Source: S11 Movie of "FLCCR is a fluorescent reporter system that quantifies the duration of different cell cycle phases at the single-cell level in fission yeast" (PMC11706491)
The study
The authors build a Schizosaccharomyces pombe strain (FLCCR) with four fluorescent markers to time cell cycle phases in single, unsynchronised cells. They use it to test whether the MAP kinase Sty1 affects the cell cycle in unstressed cells, including with a Sty1 version (sty1-as) that the drug 3-MB-PP1 can inhibit.

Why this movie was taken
It is a control. Reporter cells with normal Sty1 were kept in DMSO overnight (12 h) and filmed in DMSO, for comparison with drug-treated and sty1-as cells. Magenta: mCherry-Pcn1 (nucleus; punctate in S phase) and mCherry-RitC (cell membrane). Cyan: Sid2-GFP (spindle pole body and division site). Green: SynCut3-mTagBFP2 (nuclear in mitosis, cytoplasmic in S and G2). One merged panel, Airyscan confocal, maximum projection of a 3 µm stack (0.75 µm steps), EMM medium, 30°C, every 3 min for 10 h; clock in h:min. Scale bar 10 µm.

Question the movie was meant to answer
How do control cells grow, pass through the cell cycle phases and divide after overnight DMSO, and how long does each phase take?

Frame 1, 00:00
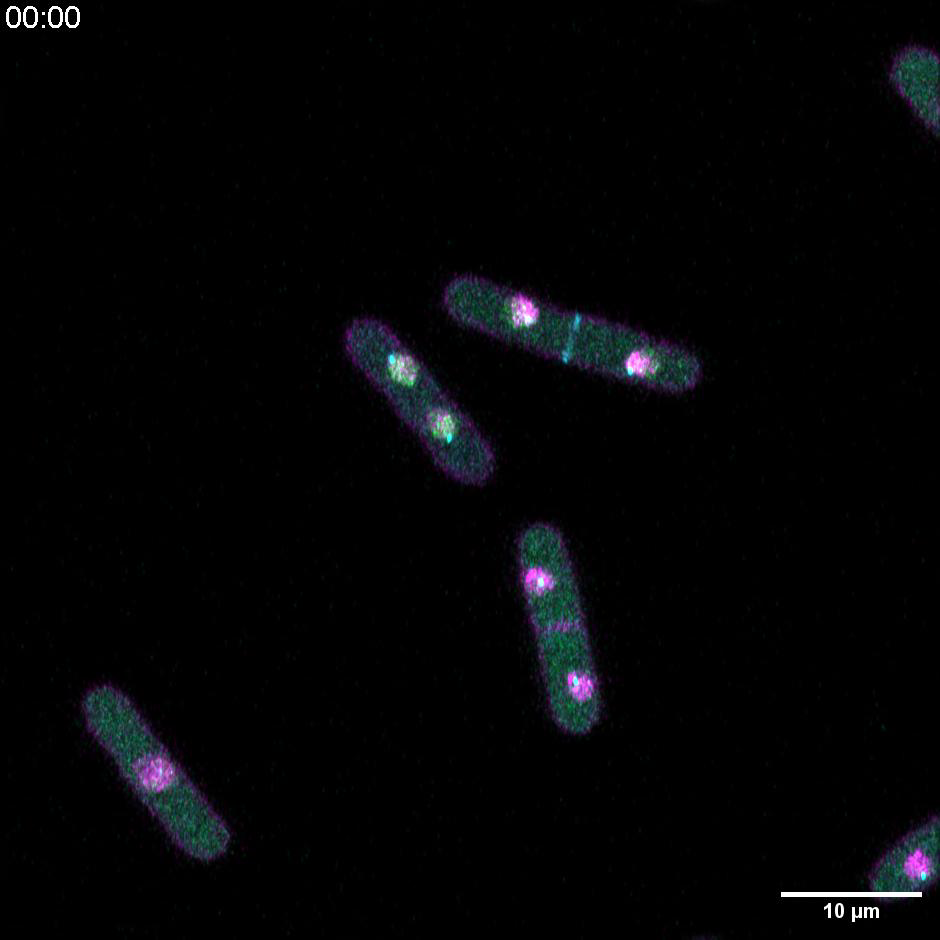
Fission yeast are rod-shaped cells that grow at their tips, mostly through a long G2, then enter mitosis at about 14 µm when Cdk1 activity rises and divide across the middle. SynCut3 enters the nucleus when Cdk1 phosphorylates it; in other work it reads Cdk1 activity in the cytoplasm, which rises some minutes after that in the nucleus (PMC12310531). Sid2, a kinase of the septation initiation network, acts at the spindle poles and then at the division site. Pcn1 (PCNA), the polymerase clamp, gathers at replication sites in S phase. G1 is normally so short that daughters replicate before they separate. Sty1 is known to link stress to mitotic entry; this DMSO control gives the normal timing against which its inhibition can be judged.

The cells are unsynchronised, so one field samples much of the cycle. One cell is in anaphase: SynCut3 is still in both nuclei, which are about 5 µm apart, each with Sid2 at its pole. Its neighbour is further on, its nuclei about 9 µm apart, SynCut3 largely back in the cytoplasm and Sid2 across the division plane. A third cell has membrane between its daughters and no Sid2 there, while clumped, bright Pcn1 suggests both nuclei are replicating. The lone mononucleate cell, with more even Pcn1 and cytoplasmic SynCut3, is probably in G2.

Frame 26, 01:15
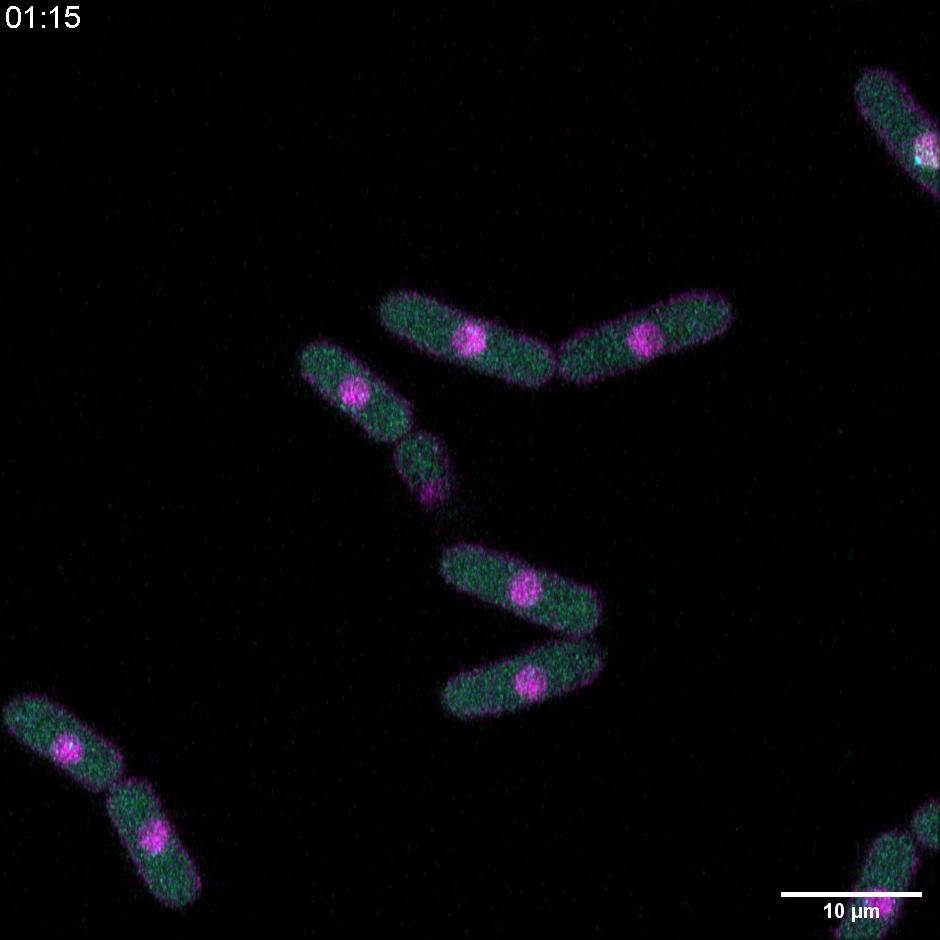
All four fully visible cells complete cytokinesis, and the lone mononucleate cell gives the full sequence. It was in late G2, as suggested: SynCut3 starts to enter its undivided nucleus at 00:03 and fills it by 00:06, so Cdk1 is active. By 00:24 its nuclei are far apart, SynCut3 is leaving them and Sid2 is just appearing at the division site. Sid2 spans the plane from 00:27 to about 00:39, membrane alone remains by 00:45, and the daughters part by about 00:57–01:00. This order fits falling Cdk1 activity letting septation signalling act at mid-cell. Mitotic entry to separation therefore takes about 55 min.

The daughters that were septated at the start part by 00:06 and grow from about 7–8 to 11–12 µm. Pcn1, clumped before separation, evens out, so they have probably finished S phase and entered G2. Sid2 lingers at their spindle poles, then fades. One small daughter looks stunted only because it tilts out of the imaged stack. At the field edge, another cell, with Sid2 at its pole and SynCut3 apparently accumulating in its nucleus, is probably entering mitosis.

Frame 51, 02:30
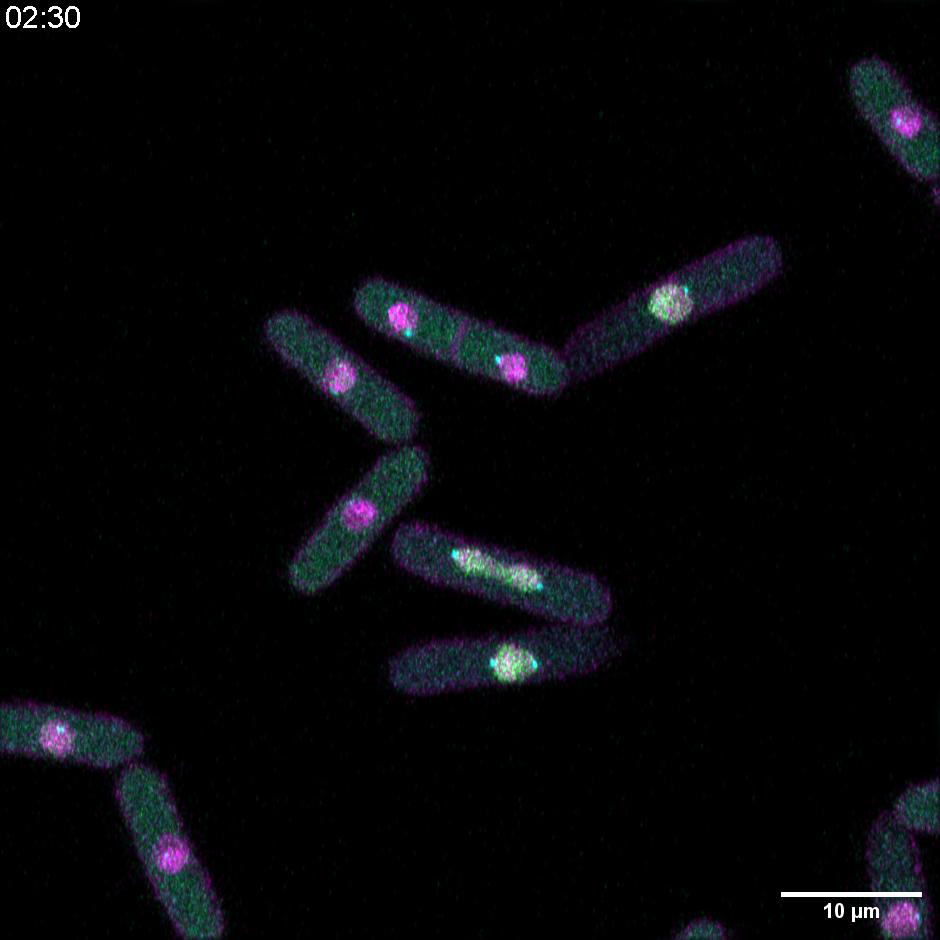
The cells born in the first hour have grown through G2 and begin their own mitoses, from about 1 h 20 min to 2 h 20 min after they parted. The shortest wait belongs to an upper daughter of the longest starting mother, which was nearly 19 µm long. It parted at about 00:27, starts to import SynCut3 by about 01:45 and has a full nucleus with Sid2 at two poles by 01:54. At 02:06 its nuclei are apart, with some SynCut3 still in them, yet Sid2 already marks the division plane. By 02:30 membrane crosses it and Pcn1 is compact and bright in both nuclei, probably as S phase begins. The cell barely lengthens meanwhile, consistent with tip growth pausing in mitosis.

Its sister begins import only at about 02:24, some 40 min later, while the pair below, parted at 00:06, is nearly synchronous: one is in early anaphase, its nucleus stretched between Sid2-marked poles, and the other has a short spindle. Entry timing therefore varies without drug effects on Sty1. These cells are about 16 µm long when they divide, somewhat above the usual 14 µm.

The "stunted" daughter now lies flat at about 13 µm, which confirms that it was tilted.

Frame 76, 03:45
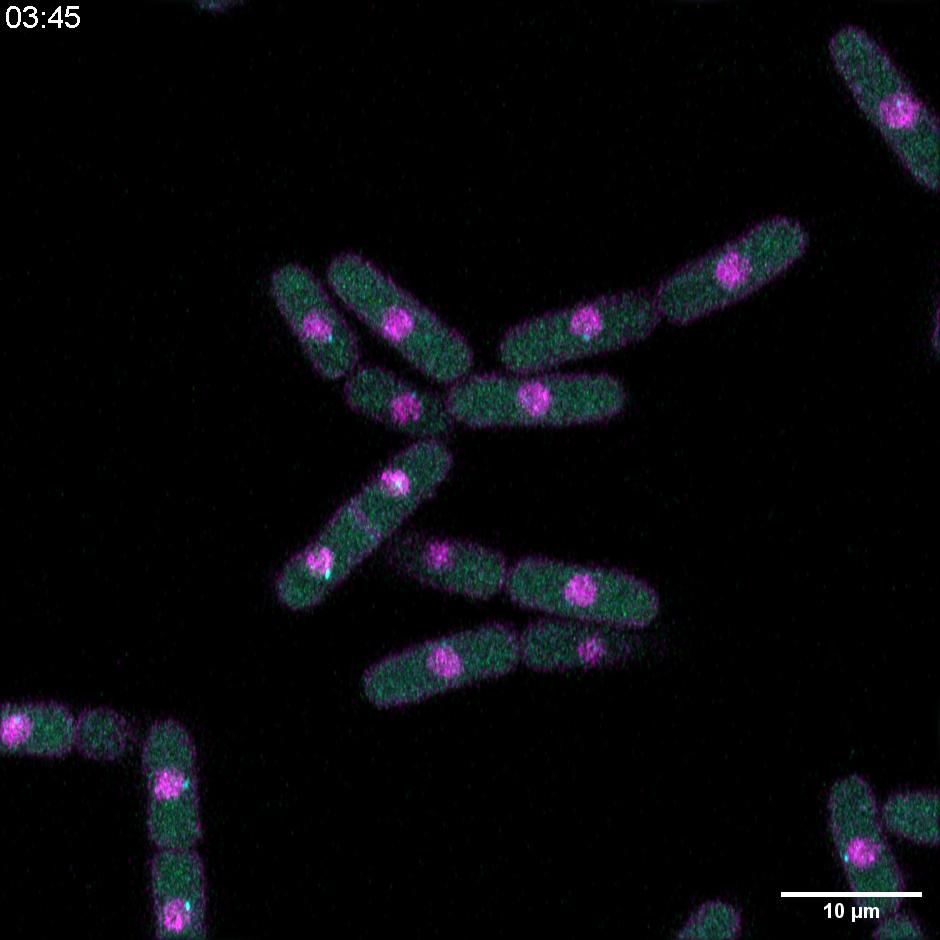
The second round of divisions sweeps through the group, and by 03:45 no fully visible cell has nuclear SynCut3, so Cdk1 activity is low in all of them. The left-hand central sisters are both about 13 µm at 02:30. One is already importing SynCut3; it is in early anaphase by 02:42, Sid2 crosses its middle at 02:54, and its daughters part by about 03:21. The other begins clear import only around 02:57–03:00, and its nucleus is full between two Sid2 poles by 03:06. It is by then about 15 µm, so sisters can differ by about half an hour and in size at entry. The cell at the upper right edge just elongates, still mononucleate, consistent with G2.

Mitotic exit overlaps with replication onset: while Sid2 is still at the division plane, Pcn1 already forms bright clumps and SynCut3 lingers in only part of each nucleus. That remnant may be nucleolar. The late sister is now septated with clumped Pcn1, probably in S phase. Earlier-born daughters show even Pcn1 and fading Sid2 poles, and are lengthening, as expected in G2. The faint daughters are probably tilted out of the stack.

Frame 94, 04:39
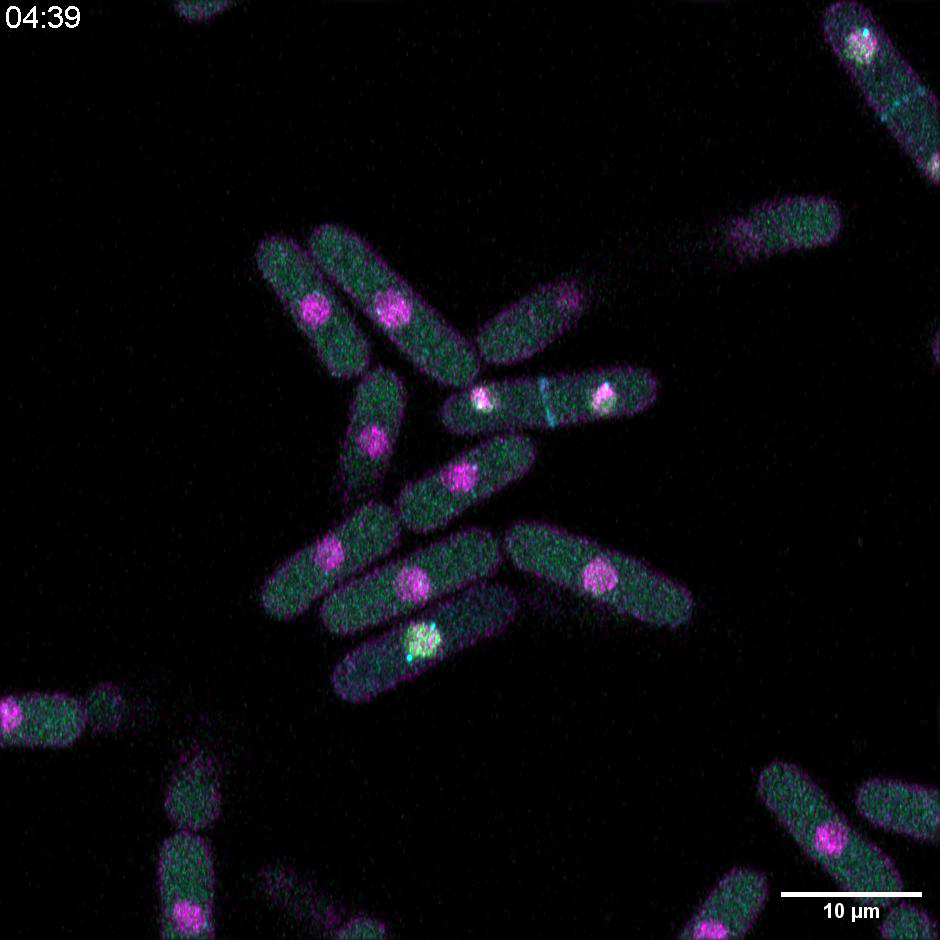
The third round of mitoses is beginning, still one cell at a time. In the horizontal central cell, about 14 µm long, SynCut3 starts entering the nucleus at 04:12 and has nearly emptied the cytoplasm by 04:21, with Sid2 at two opposed poles. Its nuclei are well apart by 04:30, and Sid2 appears at mid-cell at 04:33 and crosses it by 04:36–04:39. Bright, compact Pcn1 beside residual SynCut3 again suggests that replication begins before mitotic exit is complete. The upper-edge cell enters mitosis by 04:21, confirming it was in G2, and already has Sid2 at its middle.

The lower central cell follows, with SynCut3 entering by 04:30 and filling the nucleus at 04:39. It too is about 14 µm, shorter than most of the cells that entered in the previous round, so entry size varies.

The septated late sister's daughters are apart by 03:54. Their Pcn1 evens out over the next 20–30 min as they lengthen from about 8 to 11 µm, consistent with S phase ending and G2 growth. A faint daughter comes to lie flat by 04:12, confirming its tilt.

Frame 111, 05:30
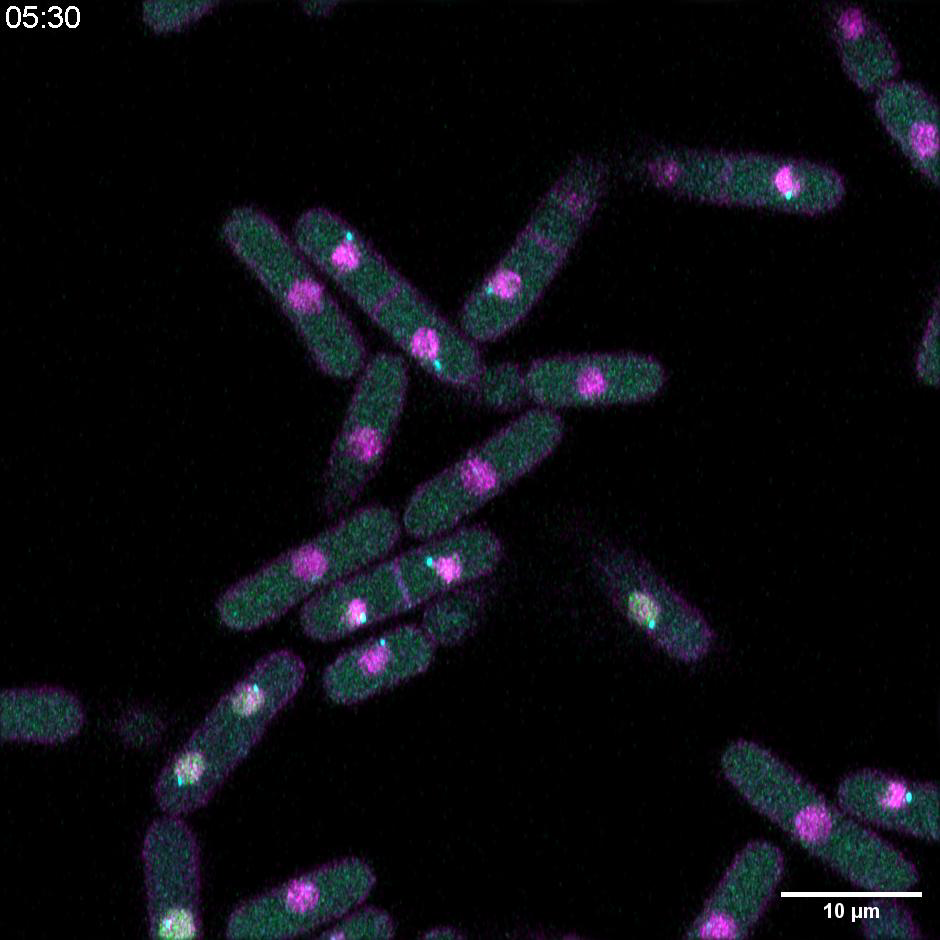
The third round of mitoses spreads through the group, and each cell passes quickly from high to low Cdk1 activity. In the long upper-left cell, SynCut3 fills the nucleus at 04:48. By 04:57 the spindle has stretched the nucleus between Sid2-marked poles, and Sid2 is at mid-cell by 05:06. Membrane has replaced it by 05:30. Its neighbours and a lower central cell run the same sequence slightly offset.

Fission yeast mitosis is known to be closed, the spindle elongating inside an intact nuclear envelope. That fits SynCut3 staying confined to the stretched nuclei while the cytoplasm is depleted, although chromatin binding could also retain it.

The two cells followed from entry around 04:12 and 04:30 have separated by 05:06 and 05:21, so about 50 min holds. Bright, compact Pcn1 in the septated cells again suggests S phase. The cell left of the long one stays in G2, growing from about 12 to 15 µm. At lower left, two cells touching end to end, possibly sisters, are minutes apart: one in anaphase, the other with nuclear SynCut3.

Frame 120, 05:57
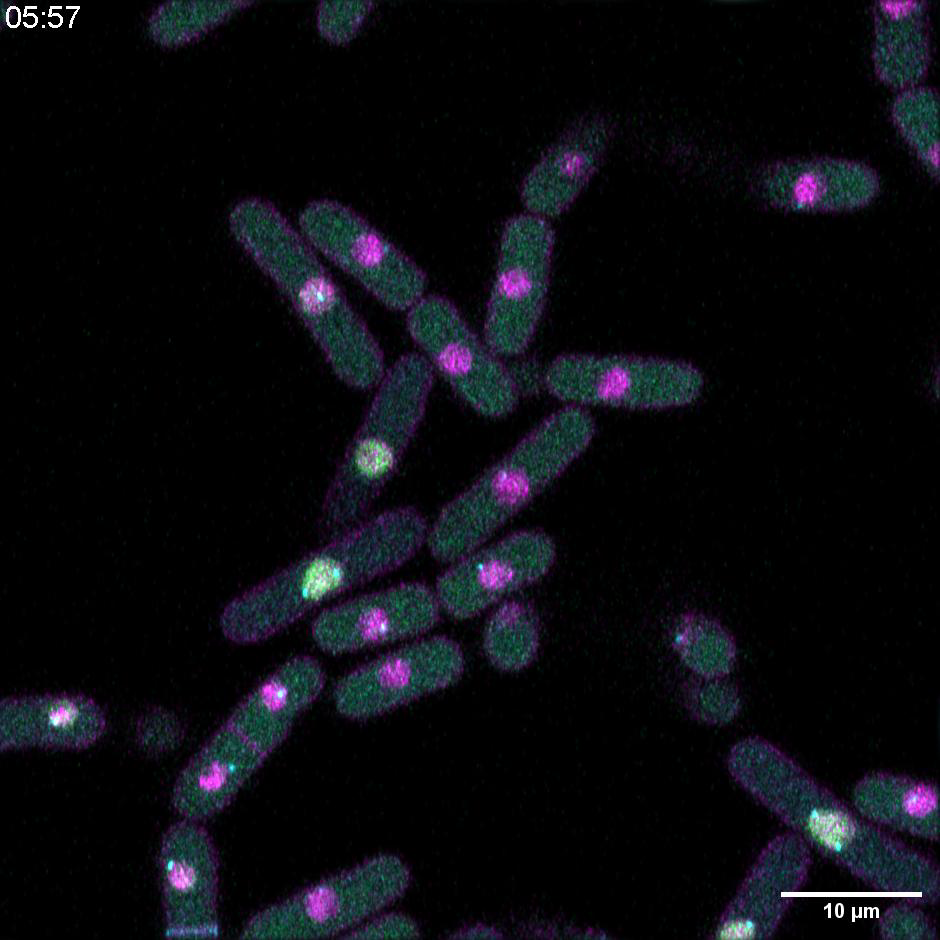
At least five cells now switch Cdk1 on within minutes of each other. In the long left-central cell, about 15 µm, SynCut3 is entering the nucleus by 05:48 beside a single Sid2 spot. By 05:54 it has nearly emptied the cytoplasm, and two Sid2 poles flank the nucleus. In the lower-right cell, Sid2 poles also flank a SynCut3-filled nucleus. The upper-left G2 cell, also about 15 µm, is just starting. In cells followed through entry, nuclear SynCut3 creeps up for about 15 min and then surges within roughly 10. That fits the known feedback in which Cdk1 activates Cdc25 and inhibits Wee1. The left-central cell's sister, end to end with it and only slightly shorter, keeps SynCut3 cytoplasmic, so age and length alone do not set the moment.

Mitotic exit keeps its timing: in the lower-left anaphase cell, Sid2 holds the division plane from about 05:33 to 05:51, then membrane replaces it. Its end-to-end neighbour follows roughly 12 minutes later. The septated long cell's daughters part around 05:40, about 50 min after entry, and their Pcn1 evens out as Sid2 fades, suggesting G2. The tilted right-hand cell's short profiles are probably daughters seen nearly end-on.

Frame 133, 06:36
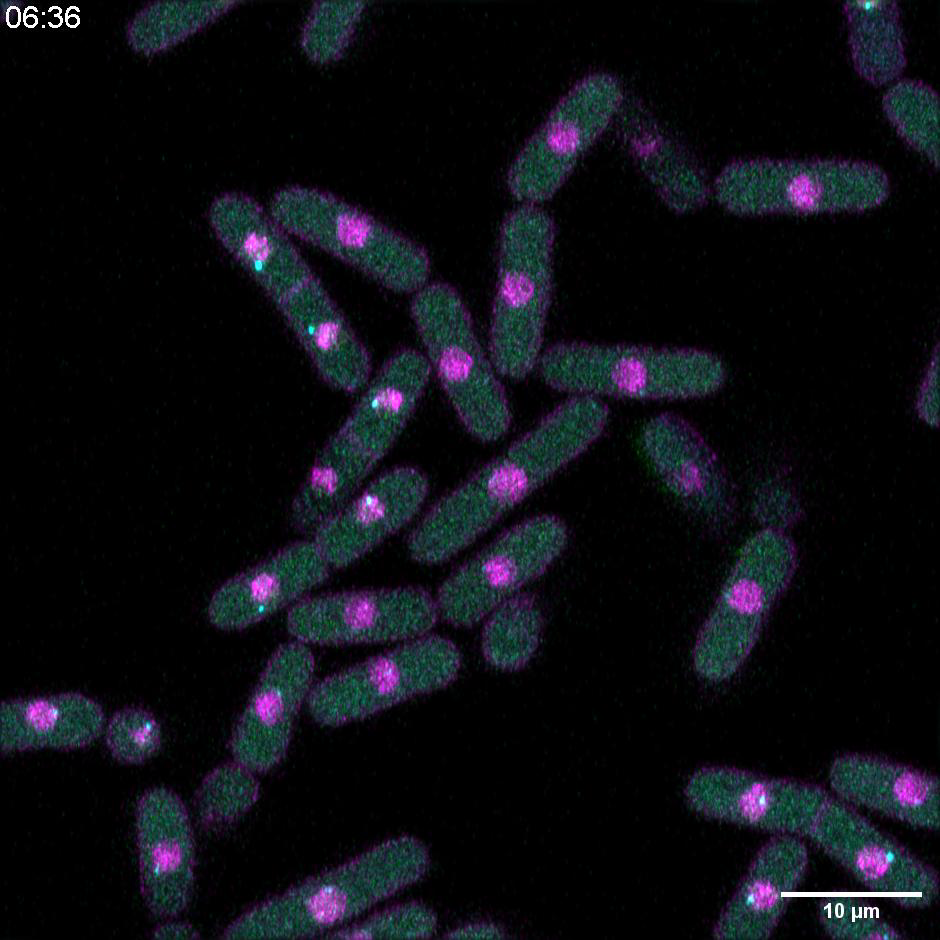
The recently started mitoses run through to cytokinesis, each cell dropping from high to low Cdk1 activity within about 30 min. In the left-central cell, nuclei are apart by 06:03, Sid2 is at mid-cell from 06:09, membrane alone remains by 06:24 and the daughters part by 06:36, about 50 min after entry. The upper-left cell follows 10–15 min later: its nucleus stretches at 06:09, Sid2 is at the plane from 06:18–06:21 to about 06:30, and it is septated at 06:36.

During exit, SynCut3 lingers mostly on the side of the nucleus away from the Sid2 pole. In fission yeast the nucleolus is known to lie opposite the spindle pole body, so this supports the nucleolar reading.

The long central cell still keeps SynCut3 cytoplasmic at about 17 µm, longer than the neighbours that divided, including its sister, the left-central cell, so it probably remains in G2. Other mononucleate cells lengthen by 1–2 µm. At the upper-right edge, a cell's cytoplasm has lost SynCut3, suggesting entry into mitosis. A tilted right-hand cell now lies flat, mononucleate and about 11 µm, which fits a young daughter.

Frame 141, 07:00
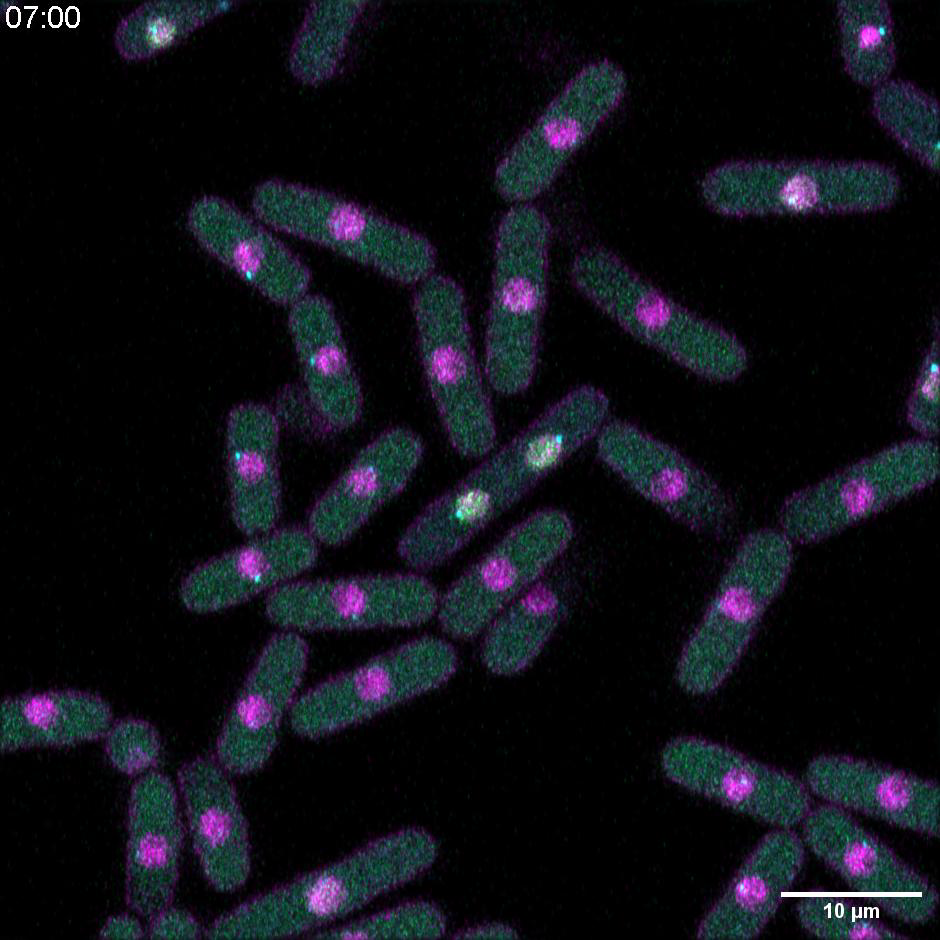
The long central cell finally switches Cdk1 on, confirming that it was delayed in G2. SynCut3 is cytoplasmic at 06:39, enters the nucleus by 06:45 and has emptied the cytoplasm by 06:48, with Sid2 at opposite sides of the nucleus at 06:51. Anaphase stretches the nucleus by 06:57, and two nuclei lie about 6 µm apart at 07:00, Sid2 still at the outer poles and not yet mid-cell. Its sister, parted from it at 03:54, entered about an hour earlier. At about 17 µm it enters larger than its neighbours, yet runs at the usual pace: whatever delayed it acted before entry, perhaps on Wee1/Cdc25 control, not on mitosis itself.

By contrast, the horizontal cell at upper right, about 14 µm, begins to accumulate nuclear SynCut3 at 06:57–07:00.

The upper-left septated cell's daughters separate by about 06:51, roughly 50 min after entry. Pcn1 becomes more even in them and in the left-central daughters while Sid2 persists at their poles, suggesting S phase is finishing.

